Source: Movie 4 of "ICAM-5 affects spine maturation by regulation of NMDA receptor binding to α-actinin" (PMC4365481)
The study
The authors use cultured mouse neurons to ask how the dendritic adhesion molecule ICAM-5, NMDA receptors and the actin-crosslinking protein α-actinin relate to each other during dendritic spine maturation.

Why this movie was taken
It belongs to a set of four live recordings, wild-type and ICAM-5 knockout neurons, each before and after NMDA. This one should be an ICAM-5 knockout hippocampal neuron, transfected at 11 days in vitro with α-actinin fused to the far-red fluorescent protein mKATE and imaged the next day at 37°C on a confocal microscope (63× objective). The single greyscale channel shows mKATE-α-actinin; brighter means more of it. NMDA (20 µM) was added, and imaging restarted after about 5 min and ran about 20 min. There are 23 frames; no clock or scale bar is visible. The paper images dendrites with their filopodia and spines.

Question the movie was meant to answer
How, if at all, does the distribution and movement of α-actinin along dendrites and their protrusions change over time after NMDA in neurons lacking ICAM-5?

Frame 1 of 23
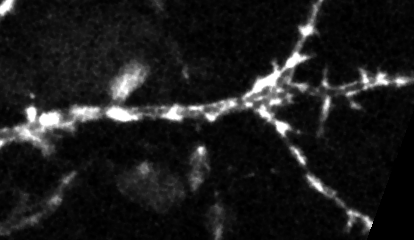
This dendrite of a young hippocampal neuron, about 12 days in vitro, is at the stage when thin filopodia are giving way to spines, and its shape depends on cortical actin crosslinked by α-actinin dimers. In other work, α-actinin binds both the cytoplasmic tail of ICAM-5, an adhesion molecule that favours filopodia and delays spine maturation, and the GluN1 subunit of NMDA receptors, where calcium-calmodulin competes with it. NMDA opens those receptors, and the calcium that enters can remodel actin and, in wild-type neurons, trigger ICAM-5 cleavage. A neuron lacking ICAM-5 tests what α-actinin does when that partner is missing.

The neuron has already had NMDA for about 5 min, so this frame is not a resting baseline. mKATE-α-actinin is unevenly distributed: it forms dense patches along the parent dendrite, often at its edges, and more at the branch point and along the daughter dendrites. It also fills short, stubby protrusions and a few longer filopodium-like ones on the distal branches. Beside the parent dendrite, one compact, very bright body could be a spine head, with a small punctum just beyond it. Without a volume marker, some bright patches may simply be thicker dendrite, and the blurred bodies nearby are probably out-of-focus processes.

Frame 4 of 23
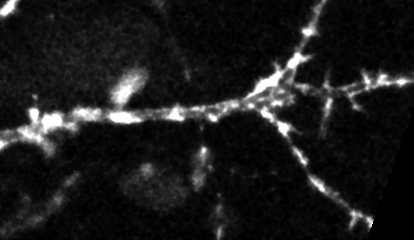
The α-actinin network in this ICAM-5-deficient dendrite is holding its arrangement: over this interval, probably under three minutes, the same dense mKATE-α-actinin patches stay at the same sites along the parent dendrite and branch point. The long filopodium-like protrusion and the short ones on the daughter branches persist. One thin protrusion does change: on the lower daughter branch, just past the fork, α-actinin that sat as a separate bead beyond a short stub now forms a continuous strand from the shaft, so actin there has probably been re-crosslinked, or the process has settled into the focal plane. The spine-like body keeps its compact head with the punctum beyond it.

Stable patches do not mean static molecules. α-Actinin at these sites may exchange on actin with balanced binding and release, perhaps because local crosslinked actin or other membrane partners retain it without ICAM-5. Any fast, calcium-driven rearrangement could also have finished before recording restarted.

The large blurred body beside the parent dendrite shortens slightly and moves toward the shaft. Neighbouring blurred processes fade at the same time, so the focal plane is probably moving through an oblique process, and small brightness differences should not be read as α-actinin redistribution.

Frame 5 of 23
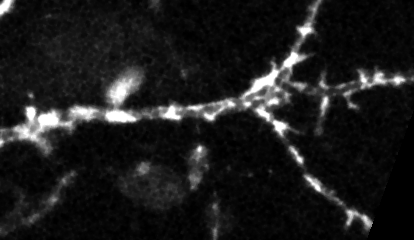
The α-actinin scaffold of this ICAM-5-deficient dendrite stays put over this single step, probably just under a minute. The dense mKATE-α-actinin patches along the parent dendrite, at the branch point and at the bases of protrusions keep their positions relative to one another, while the whole dendrite drifts slightly.

The thin protrusions change only at their ends. On the lower daughter branch, the thin protrusion carries α-actinin out into a longer, faint tapering tip, and the tapered one on the upper daughter branch also shows a little more of its fine tip. Beside the branch point, the small frayed protrusion looks more like a single thin process. Filopodial actin can turn over this quickly in other neurons, so local assembly could extend the tips while crosslinked actin anchors their bases. These differences are close to what a small focus change would produce, however, so they do not yet show protrusion motility, or a response to NMDA.

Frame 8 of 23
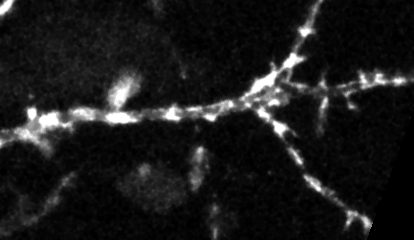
The ICAM-5-deficient dendrite keeps its α-actinin scaffold while a few thin protrusions remodel at their ends. Over about three minutes, the dense mKATE-α-actinin patches along the parent dendrite hold their places, and so does the bright spine-like head. The tapered protrusion on the upper daughter branch loses about a quarter of its visible length, and the thin one on the lower branch loses its fine tip and swings about ten degrees toward its shaft. This makes modest tip motility more likely than it looked at frame 5. Probably actin disassembly or retrograde flow outpaces assembly at these tips, while crosslinked actin steadies their bases.

The small punctum beyond the spine-like head is steady until it dims by about a third in this last frame, so it may be losing α-actinin or tilting out of focus. Within the fork, the fine meshwork looks less sharply divided, which could be rearrangement or focus.

The large blurred body beside the parent dendrite has shortened further and its near end now meets the shaft patch. It could be contracting, but a moving focal plane cutting an oblique process would look the same. No protrusion clearly matures into a spine, and these changes cannot be assigned to NMDA from this recording alone.

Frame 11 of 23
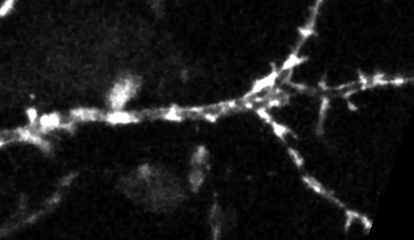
The ICAM-5-deficient dendrite keeps its α-actinin scaffold in place for roughly another three minutes, and the changes are confined to fine processes and the mesh at the fork. The dense mKATE-α-actinin patches hold their sites. The tapered protrusion on the upper daughter branch extends briefly, then falls back to the shortened length it had at frame 8, so its loss of length has not been made good. The thin one on the lower branch lengthens slightly, then bends more strongly toward its shaft with a bead near its tip. Actin at these tips is probably assembling and disassembling, with one process fluctuating and the other, so far, retracted.

Within the fork, α-actinin again resolves into separate puncta joined by dimmer strands. The punctum beyond the spine-like head also brightens again, so its earlier fading was not lasting α-actinin loss; focus or tilt could explain both recoveries.

On the side branch, the hooked protrusion keeps the compact bright end beyond a dimmer neck that it already had at frame 8, with no gain beyond its ordinary frame-to-frame variation. It could be a small spine head, but nothing here shows maturation or an NMDA response.

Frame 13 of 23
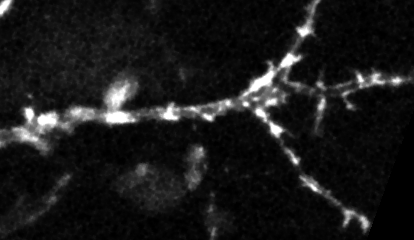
The ICAM-5-deficient dendrite still holds its α-actinin scaffold over about two more minutes, and only the finest protrusions differ. The mKATE-α-actinin patches along the parent dendrite and the puncta in the fork keep their spacing as the whole dendrite drifts, so these sites probably retain crosslinked actin without ICAM-5.

The hooked protrusion on the side branch keeps its compact end, only slightly dimmer, which gives no sign of α-actinin leaving it or of the end enlarging. On the lower branch, the thin protrusion becomes fainter and straighter, while the tapered one on the upper branch stays short and turns its tip slightly. These changes fit actin turnover or swivelling at the tips, although slight focus shifts could contribute, as with the dimmer punctum beyond the spine-like head.

The labelled dendrite has dimmed gradually since frame 1, by roughly a tenth to a sixth depending on the region. Because neighbouring processes fade too and the patches keep their contrast against the shaft, this is more likely bleaching and slow focus drift than dispersal of α-actinin. The blurred body beside the shaft has lost about a quarter of its starting length.

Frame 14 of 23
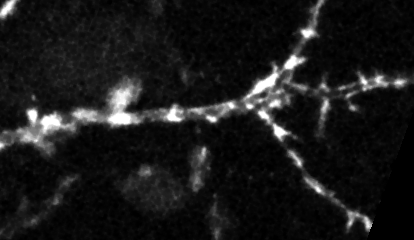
The ICAM-5-deficient dendrite keeps its α-actinin scaffold over this step of just under a minute, and only one thin protrusion clearly appears to redistribute the protein. On the lower daughter branch, the protrusion that had become faint now carries more mKATE-α-actinin at its base, continuous with the dense shaft patch, and a weak bead near its tip. Probably α-actinin is rebinding actin there as filaments reassemble, although the thin process could simply have swung back into focus.

The hooked protrusion on the side branch keeps its compact end beyond a dim neck, essentially unchanged from frame 13. A persistent compact end is what a small spine head would show, but it does not grow here, and without a synaptic marker it cannot be called one. The shaft patches and fork puncta keep their spacing, so a delayed, NMDA-driven dispersal of α-actinin is still not evident.

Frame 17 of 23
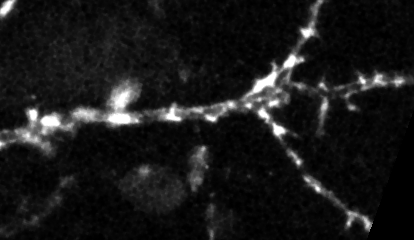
The ICAM-5-deficient dendrite keeps its α-actinin scaffold for roughly another two to three minutes, while its thinnest protrusions keep flexing and fluctuating without net growth. On the lower daughter branch, the thin protrusion extends as a more continuous mKATE-α-actinin strand, then fades to a faint taper, its base still joined to the dense shaft patch. The protrusion on the upper branch bends its tip slightly but gains no length, staying as short as it was at frame 13. This probably reflects actin turnover and bending at the tips, with crosslinked actin steadying the bases.

The hooked protrusion on the side branch keeps its compact end throughout, and its neck now looks more continuous, but the end does not enlarge, so maturation is not shown. The spine-like head dims only by a few per cent, no more than its surroundings, while the small punctum beyond it weakens more clearly; bleaching and slight defocus could explain both. Shaft patches and fork puncta remain in place, still without progressive α-actinin redistribution.

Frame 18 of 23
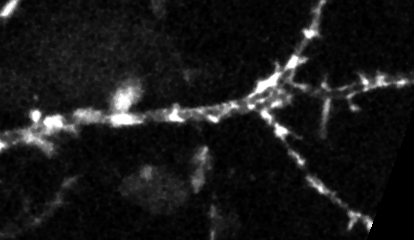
The ICAM-5-deficient dendrite keeps its α-actinin scaffold over this step of just under a minute, and only the mKATE-α-actinin in thin protrusions shifts slightly. The long filopodium-like protrusion hanging from the side branch loses about a tenth of the signal in its brighter part near the dendrite and looks more even, yet its outer part and length hold. Crosslinker could therefore be unbinding or spreading along a persisting actin core, although a small tilt out of focus would look similar. On the lower branch, the thin protrusion recovers a defined tip after its faint taper at frame 17 and reaches slightly farther, again a reversible fluctuation and not retraction.

The spine-like head stays compact and does not regain signal, continuing the same slow dimming as the rest of the dendrite, so there is no sign that it is gaining or selectively losing α-actinin. The fork mesh resolves into clearer strands and gaps, but its main puncta stay in place, which favours focus or minor local rearrangement over dispersal. No NMDA-linked trend is evident.

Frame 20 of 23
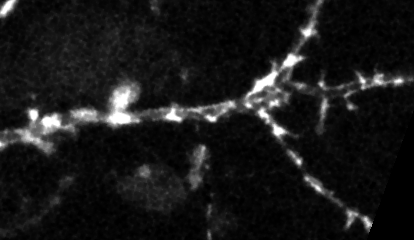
The ICAM-5-deficient dendrite keeps its α-actinin scaffold for just under two more minutes, while the crosslinker keeps shifting within thin protrusions that persist. In the long filopodium-like protrusion on the side branch, mKATE-α-actinin is again somewhat more peaked in the part nearer the dendrite and dimmer toward the tip, with little change in length. That near part only partly recovers, and its total stays at the lower level reached at frame 18. Exchange on a surviving actin core could produce this, as could tilting of the process, and bleaching lowers the whole side branch.

The thin protrusion on the lower branch draws back its tip from the reach it had at frame 18 and fades toward the end again, while the small one on the upper branch near the fork keeps its length, so neither shows a sustained direction here.

Just before the fork, the shaft shows brighter margins around a dimmer interior, as expected if α-actinin crosslinks mainly cortical actin, though a slight focus change probably makes this clearer. No NMDA-linked trend is evident.

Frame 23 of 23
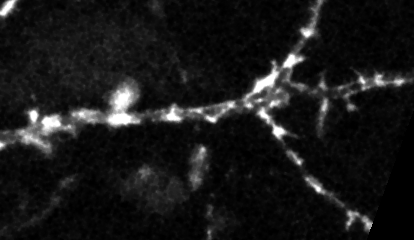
The ICAM-5-deficient dendrite ends the recording with its α-actinin scaffold essentially where it began. Over these last two to three minutes, the dense mKATE-α-actinin patches on the shaft and the spine-like head stay in place, while the fork mesh blurs and partly re-resolves around the same main puncta. The thin protrusion on the lower branch fills toward its tip and then fades, and the long filopodium-like one keeps its length with more crosslinker nearer the dendrite. On the side branch, a short stubby protrusion shows a fine, slightly beaded extension in the last frame, perhaps a new filopodial tip, though one frame cannot show that it lasts. The hooked protrusion keeps its compact end without enlarging.

Across about 20 minutes, then, α-actinin patches neither disperse nor accumulate progressively in protrusions; the dendrite's overall dimming is probably bleaching with focus drift. Two processes do change in one direction: the tapered protrusion on the upper branch ends about a third shorter than it began, and so does the blurred body beside the shaft, which may only be an oblique process leaving the focal plane. Local actin crosslinks or partners other than ICAM-5 probably hold the patches. This recording alone cannot establish a need for ICAM-5: receptor activation is not reported, the first five minutes are missing, and comparison across wild-type and untreated neurons is needed.

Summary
Dendrites and their protrusions are shaped by cortical actin, which α-actinin crosslinks; NMDA-receptor calcium can remodel this network. In this ICAM-5 knockout neuron, the first frame (about 5 min after NMDA) already shows mKATE-α-actinin in dense patches along the shaft, at the fork and at protrusion bases, and in a bright spine-like body.

Those patches keep their positions at about 6 min of recording (frame 8), 11 min (frame 13), 15–16 min (frame 18) and 20 min (frame 23), while the whole dendrite drifts. Their contrast with the dimmer stretches between them does not fall, so α-actinin is not spreading out, although individual molecules may still exchange. The labelled dendrite dims by about 10–25%. It faded at a similar rate before NMDA, so bleaching and focus drift are the likely causes.

Remodelling is confined to thin processes. The protrusion on the lower branch repeatedly fades, refills and swings. The tapered one on the upper branch shortens by about a third, mostly by frame 12, and does not recover. The long filopodium-like protrusion keeps its length while its part nearest the dendrite dims. No protrusion clearly becomes a mature spine.

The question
This movie answers the question partly. From roughly 5 to 25 min after NMDA, α-actinin keeps its distribution along the shaft and in the spine-like head, without progressive dispersal or accumulation in protrusions; frames 1, 13 and 23 show this best. Changes in thin protrusions are mostly reversible (frames 5, 8, 11, 14, 17, 18 and 20), except for the shortened tapered protrusion.

The companion recording of the same dendrite before NMDA shows the same patches, so NMDA did not visibly rearrange them. The tapered protrusion was already shortening then, so its shortening cannot be credited to NMDA. The wild-type dendrite also keeps its main α-actinin sites before and after NMDA, while its thin protrusions change; at this coarse level the recordings do not separate the genotypes. Spine-level counts across several cells, and proof of receptor activation, would be needed to support a requirement for ICAM-5 in NMDA-driven redistribution. Other work reports that ICAM-5 deficiency leads thin spine heads to retract after NMDA (PMC3270525); here the spine-like head and the hooked protrusion's end both persist.

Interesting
The hooked side-branch protrusion carries a compact end on a thin neck in almost every frame. The end keeps its brightness while the neighbouring shaft dims by about a quarter. It could be a small spine head that holds α-actinin, or it could simply be better focused than the shaft. It does not enlarge. Confidence is moderate that it persists, low about its identity. Z-stacks with a membrane marker and PSD-95 would test this.

The fork holds a mesh of α-actinin puncta and strands whose main puncta survive repeated blurring. It may be a crosslinked actin lattice stabilising the branch, or several overlapping processes. Confidence is moderate that it persists, low about its function. Super-resolution actin imaging, photobleaching recovery and α-actinin knockdown could distinguish these.

The blurred body beside the parent shaft shows the largest change in the movie: it shortens by about a third and comes to meet the shaft patch, mostly by frame 13. It was already slowly shortening late in the pre-NMDA recording, while a neighbouring process faded steadily in both, which favours an oblique process cut by a drifting focal plane. Real contraction of a large protrusion remains possible. Confidence is high that the image changes, low about the cause. Volumetric imaging with a cell-fill marker, with and without NMDA, would decide.

